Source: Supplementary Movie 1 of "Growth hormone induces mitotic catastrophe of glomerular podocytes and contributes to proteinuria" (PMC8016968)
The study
The authors expose cultured human podocytes (cells of the kidney's filtration barrier) and mice to growth hormone (GH), and test what this does to cell signalling, the cell cycle, cell survival and kidney function.

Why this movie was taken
It is the control for the live imaging of GH-treated podocytes. The cells are conditionally immortalized human podocytes, differentiated for 14 days at 37 °C and not given GH. The methods say cells were grown in a 35 mm dish at 60% confluency, treated for 48 h, then imaged for 2 h on a Leica SP8 confocal microscope with a 63x oil lens. The view is a single grey panel that looks like transmitted light; no fluorescent marker is described for it. A scale bar appears at lower right in the first frame, but its length is not given. No clock is printed, and the frame interval is not stated.

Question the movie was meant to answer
How do podocytes without added GH look and behave over the filming period, and do any of them change shape, divide or die?

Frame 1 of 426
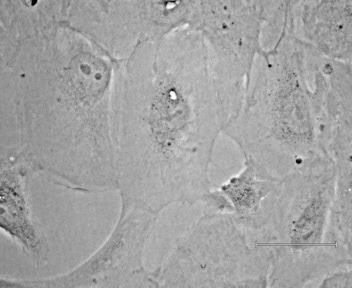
These human podocytes belong to a lineage that wraps the glomerular capillaries, where interlocking actin-rich foot processes joined by slit diaphragms hold back plasma protein. Mature podocytes scarcely divide, so lost cells are poorly replaced. The conditionally immortalized line proliferates at the permissive temperature; 14 days at 37 °C inactivates its T antigen, and cells leave the cycle and spread. This untreated dish gives the baseline against which GH-driven changes in shape, division or death will be judged.

At the start, most cells are in interphase and firmly attached: they lie so thin that their lamellae barely differ from the medium, while organelles crowd around the nucleus as granules, probably mitochondria, lysosomes and lipid droplets. One large cell shows an intact oval nucleus with two dense nucleoli, which rules out mitosis there. Neighbours meet along fine borders, and smooth, concave edges around cell-free gaps suggest actomyosin tension held between adhesions; true foot processes and slit diaphragms cannot be seen here.

One compact, granular cell beside the central gap stands out, with a bright, steep edge and dark rounded bodies along it. It could be retracting, migrating or stressed; a single frame cannot say which. No cell is rounded for division or clearly fragmenting.

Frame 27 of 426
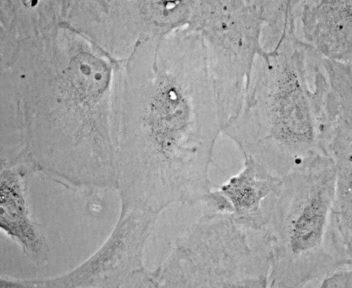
The podocytes hold their shape and attachments across this first change of image, although the time that separates the two views is unknown. The clear nucleus keeps its envelope and both nucleoli, and no cell rounds up, blebs or breaks apart. The granules around several nuclei have rearranged only slightly while staying clustered there, which fits short-range organelle transport along microtubules; so small a change also suggests that little time has passed.

The one visible change at a cell edge is local: along the upper border of the large cell-free gap, the darkest part of the crease has gone, leaving a shorter, thinner line beside it, and the margin where it lay is now faintly scalloped. A small ruffle or fold has probably flattened as actin turned over, without the cell advancing much; a slight focus change could contribute.

The compact cell keeps its outline, its steep edge and the dark bodies along it. Nothing here suggests rapid retraction or migration, but slow stress is not excluded.

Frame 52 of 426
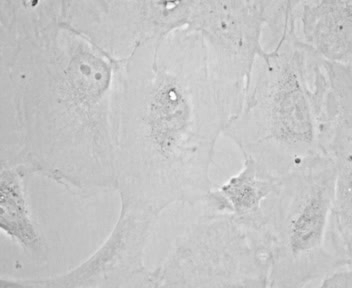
The podocytes remain spread and attached, with no sign of division or death. The large cell keeps its oval nucleus and two nucleoli, and the granules of its neighbours stay gathered around their nuclei. Those granules look fainter only because contrast has dropped across the whole field, cell-free gaps included, so this is not organelle loss.

The clearest activity is again at the upper border of the large gap, where what was left of the straight crease has given way to a short, irregular, scalloped fold; a dark clump on it could be a particle drifting past in the medium, as others do in the gap. The margin has not clearly advanced, so the cell is probably cycling a small ruffle through local actin assembly and contraction rather than migrating. The smooth concave edges elsewhere hold their curves, consistent with balanced tension and adhesion.

The compact cell still keeps its outline and the rounded bodies along its edge, without blebbing or fragmenting, which argues against rapid collapse.

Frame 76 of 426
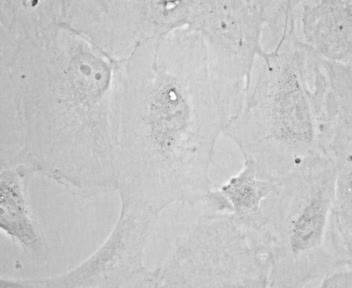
The podocytes show no measurable change over this interval: they stay spread and attached, the large cell keeps its nuclear envelope and both nucleoli, and no cell rounds up, blebs or fragments. The scalloped fold above the large gap and the compact cell's edge bodies also keep their form.

This stillness is too complete to read as physiology. Even the fine perinuclear granules hold the same pattern, whereas in living cells vesicles and mitochondria normally shift within seconds to minutes through motor transport and cytoplasmic agitation. Since these granules rearranged earlier, a sudden arrest of all transport is unlikely; more probably the movie is holding one exposure across many frames. The interval therefore adds little evidence for stable adhesion or survival, and the number of frames cannot be used to time the ruffle or organelle movement.

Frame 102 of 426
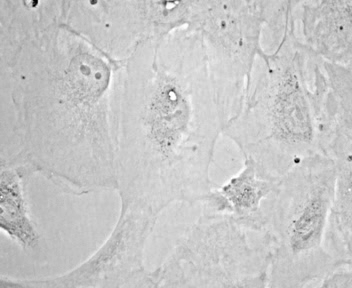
The podocyte above the large gap is still remodelling its free edge while the rest of the layer stays in place. Its scalloped fold smooths into a fine line early in the interval, and by the end a thin dark crease lies further along the same border, where the margin bulges slightly into the gap. This fits a ruffle dying down at one site while actin assembly pushes out another nearby, though a shift of the same fold is also possible. The concave border beside it keeps its curve, so this is local edge sampling, not migration.

The movement returns in steps separated by unchanged stretches, which supports held exposures rather than arrested transport. The granules look sharper mainly because contrast has risen. The large cell keeps both nucleoli, and its central neighbour shows an elongated nucleolus-like body, consistent with interphase. The compact cell remains anchored and intact, and no cell divides or dies.

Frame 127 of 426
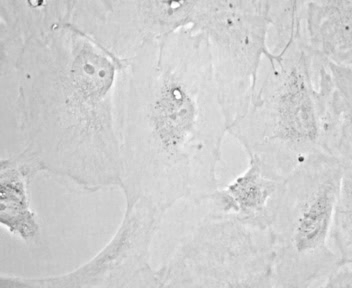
The podocytes on two free borders are pulling in or reorganising their margins, while the layer as a whole stays attached. The granular cell at the left of the large gap has changed most: its tapered lower end is now shorter and blunter, with a knobbly outline. The whole field has shifted the opposite way, so this is a real shape change. Actomyosin contraction with release of adhesions at the tip probably drew it in, though rounding from stress could look similar. Across the gap, the dark crease has flattened into a smooth, faint band, as expected of a ruffle that subsides without advancing the cell.

Near the upper right, the thin process between two cells now ends in a fork, perhaps a new filopodium or a retraction fibre. The change appears after a held stretch, so its speed is unknown.

The elongated nucleolus I described in the central cell now resolves as two separate bodies, probably two nucleoli seen at a different focus or angle. No cell divides or dies.

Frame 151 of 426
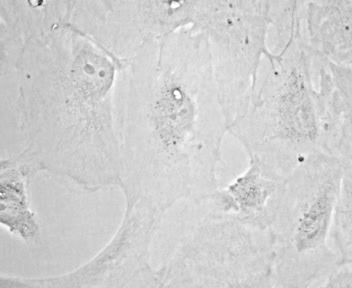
The podocytes show no visible change over this interval. The retracted tip of the granular cell beside the large gap, the forked process between the upper-right cells and the smooth band on the gap's upper border all keep the form they had just taken. The two nucleoli of the large cell and the two bodies in its central neighbour also stay the same.

The fine granules around every nucleus hold one pattern as well, so this is most likely another held exposure rather than a pause in living cells, where organelle transport and actin turnover would normally continue. It therefore cannot show whether the blunt tip has re-anchored or is still contracting, or whether the fork is a lasting filopodium or a brief retraction fibre. Nor does it add evidence for survival, beyond the absence of any dividing or dying cell already noted.

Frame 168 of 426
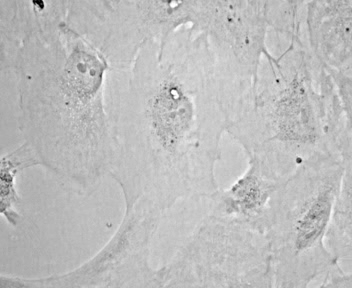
Two podocytes are pulling away from neighbours or open space while staying tethered. The granular cell beside the large gap has drawn most of its body out of view; fine strands still run from it to the gap's upper border, and its blunt lower end is now a short fork. These look like retraction fibres, left where adhesions hold while actomyosin contracts the body, but the cell may also be migrating away.

The large cell's nucleus, with both nucleoli, has moved together with its right edge, much further than the central nucleus did. Thin strands span the space left behind, so contraction probably carried the nucleus along through its links to the cytoskeleton. The same cell has given ground at the large gap: its fold there has faded into a thin margin, and next to it the gap now arches up by roughly a third of a nuclear width, leaving a blunt V of lamella between two bays.

The forked process has lengthened, and strands meet at a new node at the lower right, perhaps also under tension. All this appears in one step, then holds, so its speed is unknown. No cell divides or fragments.

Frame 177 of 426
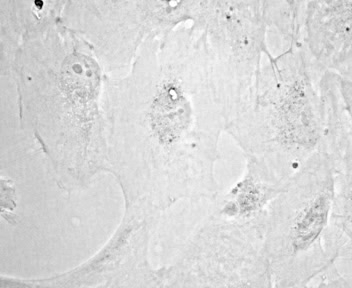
The granular podocyte has finished detaching from the large cell above the gap. The strands that joined them are gone, and only the blunt, pale tip of its body remains in view. Where the strands were anchored, the large cell now carries a short, thick fold with fine spikes pointing into the cleared space. Probably the tethers released under actomyosin tension and the freed margin folded or began ruffling; the spikes could be remnants of retraction fibres or new filopodia.

The large cell also seems to be relaxing on its opposite side: the dense crease against its nucleus has faded and the edge has softened, though focus has changed too. Its nucleus stays intact; a small third nucleolus-like body probably came into focus.

The compact cell has lost its steep upper edge and shows a rounded lobe at its lower left, so it is remodelling, perhaps with a bleb, but it remains attached. At lower right, the node has given way to a looser strand. No cell divides or fragments.

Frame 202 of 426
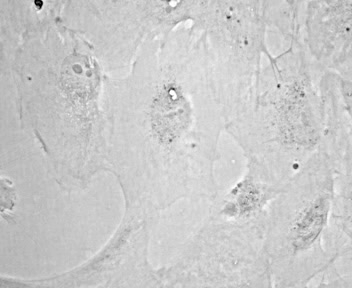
The podocytes change very little in this step, probably because little time separates it from the last view. The fine granules beside the central and upper-right nuclei keep nearly the same pattern, with only small rearrangements, whereas in the step before they had been widely reshuffled; organelle transport would not be expected to stop and restart across the whole layer at once.

On the large cell, most of the fine spikes beside the fold have gone, leaving a smoother, straight ridge, and a faint crease farther up its outer side has weakened. The spikes were probably remnants of retraction fibres or short-lived filopodia, now withdrawn as actin turned over; they left no new contact with the granular cell. That cell keeps its blunt tip in view with a shorter brush of fibres, but over so short a step this does not show that its retreat has paused.

The compact cell's rounded lobe persists with little change, which for the same reason cannot separate a transient bleb from a stable protrusion or a large internal body. The large cell keeps its nucleoli, with bright streaks now across its nuclear edge, perhaps a surface fold. No cell divides or dies.

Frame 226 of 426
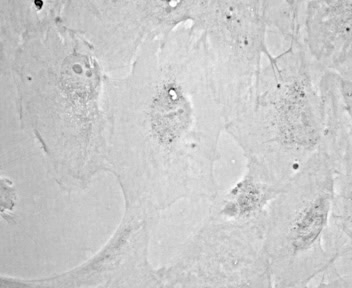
The podocytes show no visible change over this interval. The large cell keeps its nucleus, nucleoli and the bright streaks across its edge, and two fine strands still cross the space beside it. The granular cell's blunt tip and brush of fibres, the forked process and the compact cell's lobe also stay as they were.

The granules beside the central and upper-right nuclei hold the same pattern too. In living cells these would normally drift or be carried by motors, so this is most likely another held exposure rather than a pause in transport. It therefore cannot test whether the granular cell has stopped retreating or has re-anchored. Likewise, the lobe's unchanged shape does not favour a stable protrusion over a bleb. No cell is seen dividing or dying, but the interval adds little new evidence of survival.

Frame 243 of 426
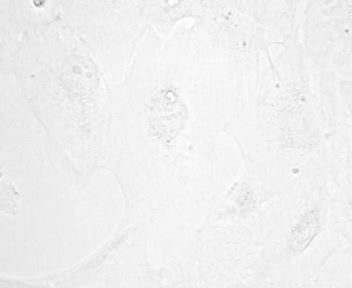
The large podocyte is drawing its outer side in and parting from its central neighbour. Its outer margin, marked before by a thick fold, is now a fine line that lies about a quarter of a nuclear width closer to the nucleus and runs straight down to the V of lamella at the large gap, so the cell has become narrower rather than more spread. On the opposite side, the shallow space between it and the central cell has deepened into a smooth U beside the nucleus, where the dense crease was. Both fit actomyosin tension pulling thin margins in as adhesions let go, though the unfolding of a thick edge would also change how it looks. The bright streaks over its nucleus have gone, which fits a surface fold smoothing out, and the nucleoli persist.

The forked process has lost its central node: one strand now runs nearly straight to its anchor and a short cross-strand lies above, so a branch has probably released or slid. The border above the central cell now meets in a sharp V between two concave arcs, as expected of a margin pulled between adhesions.

Contrast has dropped sharply, so the fading of the compact cell's lobe and the granular cell's fibres cannot be read as withdrawal. These changes come in one step, then hold; no cell divides or fragments.

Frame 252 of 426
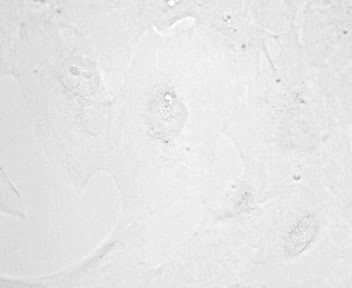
The granular podocyte has begun to respread toward the large gap, so its retreat is reversing. Its blunt, fibre-tipped end is now a broad, pointed wedge with a sharp upper edge, as expected if actin assembly and new adhesions rebuild a lamella. Higher contrast sharpens it, but does not explain the new outline.

The large cell and its central neighbour are parting further: the smooth U beside the large cell's nucleus has deepened into a pointed, cell-free wedge about half a nuclear width longer, with a dense spot at its tip, probably an adhesion still holding the two margins together. The large cell keeps its nucleus and nucleoli. The margin above the central cell is remodelling too: its V between two concave arcs has opened into a shallower, thick, bright ridge. An anchor point has probably slid or released and let the edge fold or ruffle.

The upper-right process stays a straight strand, while the cross-strand above it has bowed and now carries a dense node, so tension there has probably been redistributed rather than the old branch restored. The compact cell stays attached, with a bright strand now reaching from its far side, possibly a tether. No cell divides or fragments.

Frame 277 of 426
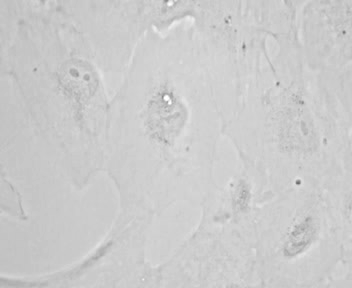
The podocytes stay attached and in interphase, with modest remodelling at their free edges. The granular cell holds the tip of its wedge beside the large gap, but its upper edge now bows outward and curves down to that tip. Its lamella is probably filling out behind a fixed adhesion, so the respreading continues without the tip advancing.

The wedge-shaped space between the large and central cells keeps its sharp lower point, still marked by a dense spot, so the two cells remain parted but probably pinned there. The thick ridge above the central cell also persists, so that fold is not a brief ruffle.

The compact cell's granular body has narrowed to an upright oval, and the strand on its far side is now a short, thick stub beside a small pale flap, perhaps a tether recoiling or folding. Focus has clearly changed, which also explains the sharper nucleoli and the nucleolus now visible in the upper-right cell, but sharper focus alone would not be expected to make the body narrower, so some of the narrowing is probably real. No cell divides or fragments.

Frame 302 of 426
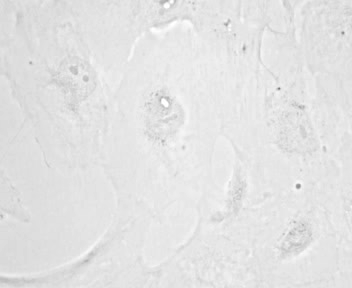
The large podocyte is withdrawing from the large gap. The V of lamella that pointed into the gap is gone, and the lower margin now lies as a faint, nearly straight line about half a nuclear width closer to the nucleus. A thin dark thread runs along the outer end of this new margin, probably a retraction fibre or folded edge left as adhesions released and actomyosin drew the sheet in; lost contrast could still hide a very thin remnant. Granules have gathered more densely beside the nucleus, as expected when cytoplasm is drawn in.

The compact podocyte is elongating along the edge of the small gap beside it. Its granular body now tapers up the gap's border and down toward the lobe, with a steep, bright edge restored on the gap side. It has not clearly gained area, so it is more likely being stretched between neighbours, or drawing in sideways, than respreading; it does not round up or bleb.

The ridge above the central cell has smoothed, and the upper-right process now bows outward into a longer arc, probably under altered tension. The granular cell's tip has barely moved. Nuclei with nucleoli remain, and no cell divides or fragments.

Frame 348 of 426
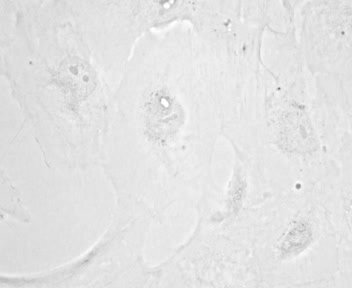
The podocytes show no visible change over this interval. The thread above the large gap, the granular cell's tip, the bowed upper-right process and the compact cell's tapered body all keep the form they had just taken, and the nuclei keep the same nucleoli.

The fine granules around the central, upper-right and lower-right nuclei also hold one pattern. Living cells would normally jostle and carry these organelles within seconds to minutes, so this is most likely another held exposure, longer than the earlier ones, rather than a pause in transport. It therefore cannot show whether the thread is a lasting retraction fibre, whether the large cell is still withdrawing, or whether the compact cell is still elongating or has re-anchored. No cell divides or dies, but the stretch adds little new evidence about survival without GH.

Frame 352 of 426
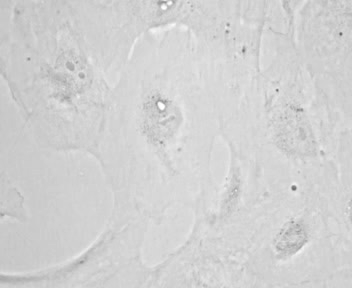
The large podocyte continues to withdraw from the large gap. Its lower margin is now a smooth, shallow arch, roughly another two-fifths of a nuclear width closer to the nucleus than the straight line it replaces, and the free part of the thread has gone, taken up or released as the margin passed. The nucleus has moved the same way, by about a fifth of its width relative to its central neighbour, and granules gather more densely below it. Contraction pulling margin, cytoplasm and nucleus together through the cytoskeleton would do this, as nuclei are coupled to the cytoskeleton through LINC complexes (PMC6357990), though the movie does not show the force itself.

The compact cell's granular body has thinned and covers less area although contrast has risen, so it is probably drawing in. The granular cell's tapered tip is now blunt with a jagged upper edge, so its leading margin has folded or partly retracted; the respreading has not been steady. The bowed upper-right process has straightened and its lower strand is no longer visible, perhaps after an attachment released. The central cell's ridge is flatter.

The change arrives in one step after the held stretch, so its rate is unknown. Nucleoli persist, and no cell divides or fragments.

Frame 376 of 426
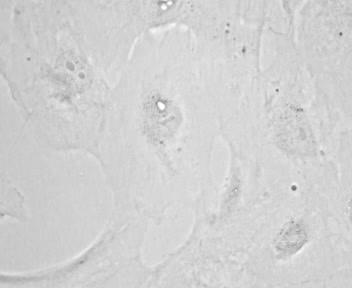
The podocytes show no visible change over this interval. The large cell's arched margin above the gap, the granular cell's jagged blunt tip, the straightened upper-right process and the compact cell's tapered body all keep the form they had just taken.

The granules around each nucleus also hold one pattern, so this is most likely another held exposure. It cannot show whether the arched margin has come to rest or is still being drawn in, or whether the granular cell is still retracting. The central nucleus shows what looks like one elongated, slanted body, so my earlier reading of two separate nucleoli is uncertain; they may overlap or join at this focus. No cell divides or fragments, but the interval adds little new evidence about survival without GH.

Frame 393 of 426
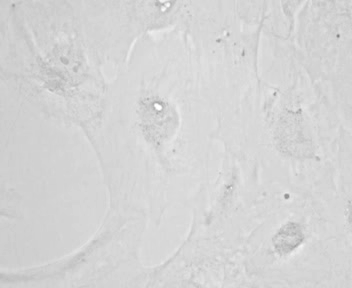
The large podocyte pulls its lamella further back from the large gap. Its low arch is gone, and the gap now reaches up toward the granules, bounded on one side by a long, smooth, concave edge that belongs to the layer next to it. The lower margin has drawn in by about another two-thirds of a nuclear width. The nucleus shifted away from the gap relative to the central cell, by about a fifth of its width, and a bright edge now lies just below the granules, as if the cell body were thickening. Together these fit actomyosin contraction drawing the cell body and nucleus up as the lower adhesions released, continuing the earlier withdrawal. A thin remnant could be hidden by the lower contrast.

The notch between the large and central cells has become a rounded pocket, probably because the tension there was redistributed. A fine thread now bridges the upper-right process and the neighbouring cell's edge. The granular cell's jagged tip has shrunk to a faint streak and the compact cell's gap-side edge has faded; low contrast leaves retraction unproven in both.

The change comes in one step, then holds. No cell divides or fragments.

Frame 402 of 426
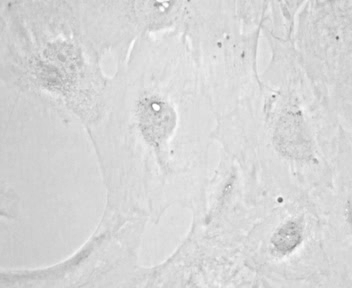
The large podocyte has kept its lamella withdrawn from the large gap. With contrast restored, its granular body ends in a sloping margin that meets the gap's long concave edge, and only a faint, straight thread runs from its outer side into the gap, probably a retraction fibre still stuck to the dish; this supports my reading of retraction. The nucleus has barely moved further. The granules look more evenly spread, as if contraction there has eased, though focus also differs.

The pocket between the large and central cells is now a sharply outlined oval, and a lens-shaped clear space stands beside the upper-right process. Both probably reflect cell edges held under tension between adhesions, but both were faintly outlined before, so new opening is unproven.

The compact cell stays a thin spindle even with contrast restored, so its loss of area is probably real rather than optical: it has drawn in or been stretched, without rounding or blebbing. The central cell's granular tail is clearer. No cell divides or fragments.

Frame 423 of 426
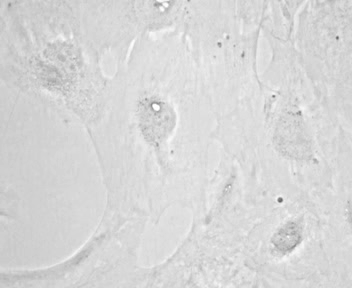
The podocytes show no visible change at the end of the film. The large cell's sloping margin, the faint straight thread beside it, the long concave edge of the gap, the oval pocket, the upper-right process and the compact cell's spindle all keep the form they had just taken.

The fine granules of the large cell and of its neighbours also hold one pattern, so this is most likely a last held exposure rather than a pause in organelle transport. It cannot show whether the large cell has stopped withdrawing.

Across the frames examined, untreated podocytes remodelled their edges and adhesions, and some drew in strongly, but none was seen dividing or dying. Held exposures and the short filming period limit what this says about survival.

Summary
Differentiated human podocytes form a thin, adherent layer in which actin assembly pushes margins out, actomyosin pulls them in, and adhesions decide which edges hold. The film contains only 16 different images, most held for about 25 frames, and they are probably not evenly spaced: the fine granules hardly move between the first five images, or between the pair at 177 and 202, but are reshuffled in most other steps. Early on (frames 1 to 126) only small ruffles change, perhaps because little time passes. By 127 to 177 the granular cell beside the large gap blunts, withdraws and loses its tethers to the large cell; it partly respreads at 252 to 277, then fades back. The main event is a stepwise retreat of the large cell. Its outer side draws in at 227, it parts from its central neighbour at 227 to 252, and its lower margin withdraws at 302, 352 and 377. The distance from its nucleus to that margin falls from about three nuclear widths to about one and a half, and the gap enlarges. Over the same period the compact cell thins from a broad polygon to a narrow spindle with about a third of its visible granular area, which fits retraction or stretching by neighbours rather than spreading.

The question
The movie answers partly. Without added GH, podocytes change shape: the granular cell retracts and partly returns, the large cell withdraws, and the compact cell narrows. No image shows a metaphase plate, furrow, daughter pair, or the many round blebs and collapsed body seen in the companion film of a dying GH-treated podocyte, so no division or death is seen. The baseline is therefore viable-looking but not static, and the late drawing-in of several cells could mean mild stress, perhaps from imaging. A few cells, few images, unknown spacing, cells leaving the view, and no DNA or death marker prevent a firm rate. The movie alone says nothing about GH's effect.

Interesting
First, two neighbours of the small gap draw in during the second half: the compact cell loses area and the lower-right cell becomes shorter and rounder (frames 227 to 402). Nucleolus-like bodies remain in the central cell, which gives no support for entry into mitosis there. Contraction or early stress is possible, but focus and contrast changed too. Confidence is moderate for the compact cell, low for the other. Longer imaging at low light dose with an actin reporter, a DNA dye and a caspase sensor would separate these.

Second, the large cell's nucleus moves with its cytoplasm as the margins withdraw (152, 352, 377), by about a fifth of its width or less relative to the central cell at each step, suggesting that cytoskeletal tension positions it. Nuclear movement generally depends on coupling to the cytoskeleton, largely through LINC complexes (PMC6357990). Confidence in the movement is moderate to high, in the mechanism low. Myosin inhibition or disrupting LINC complexes should reduce it.

Third, fine parallel striations run through the layer beside the central cell from the first image to the last, without clearly strengthening. They may be aligned stress fibres, which would suggest tension shared between neighbours; membrane folds are possible, and so is a recording pattern, because they run along one image axis. Confidence is low. Phalloidin and paxillin staining, plus traction force microscopy, would test this.

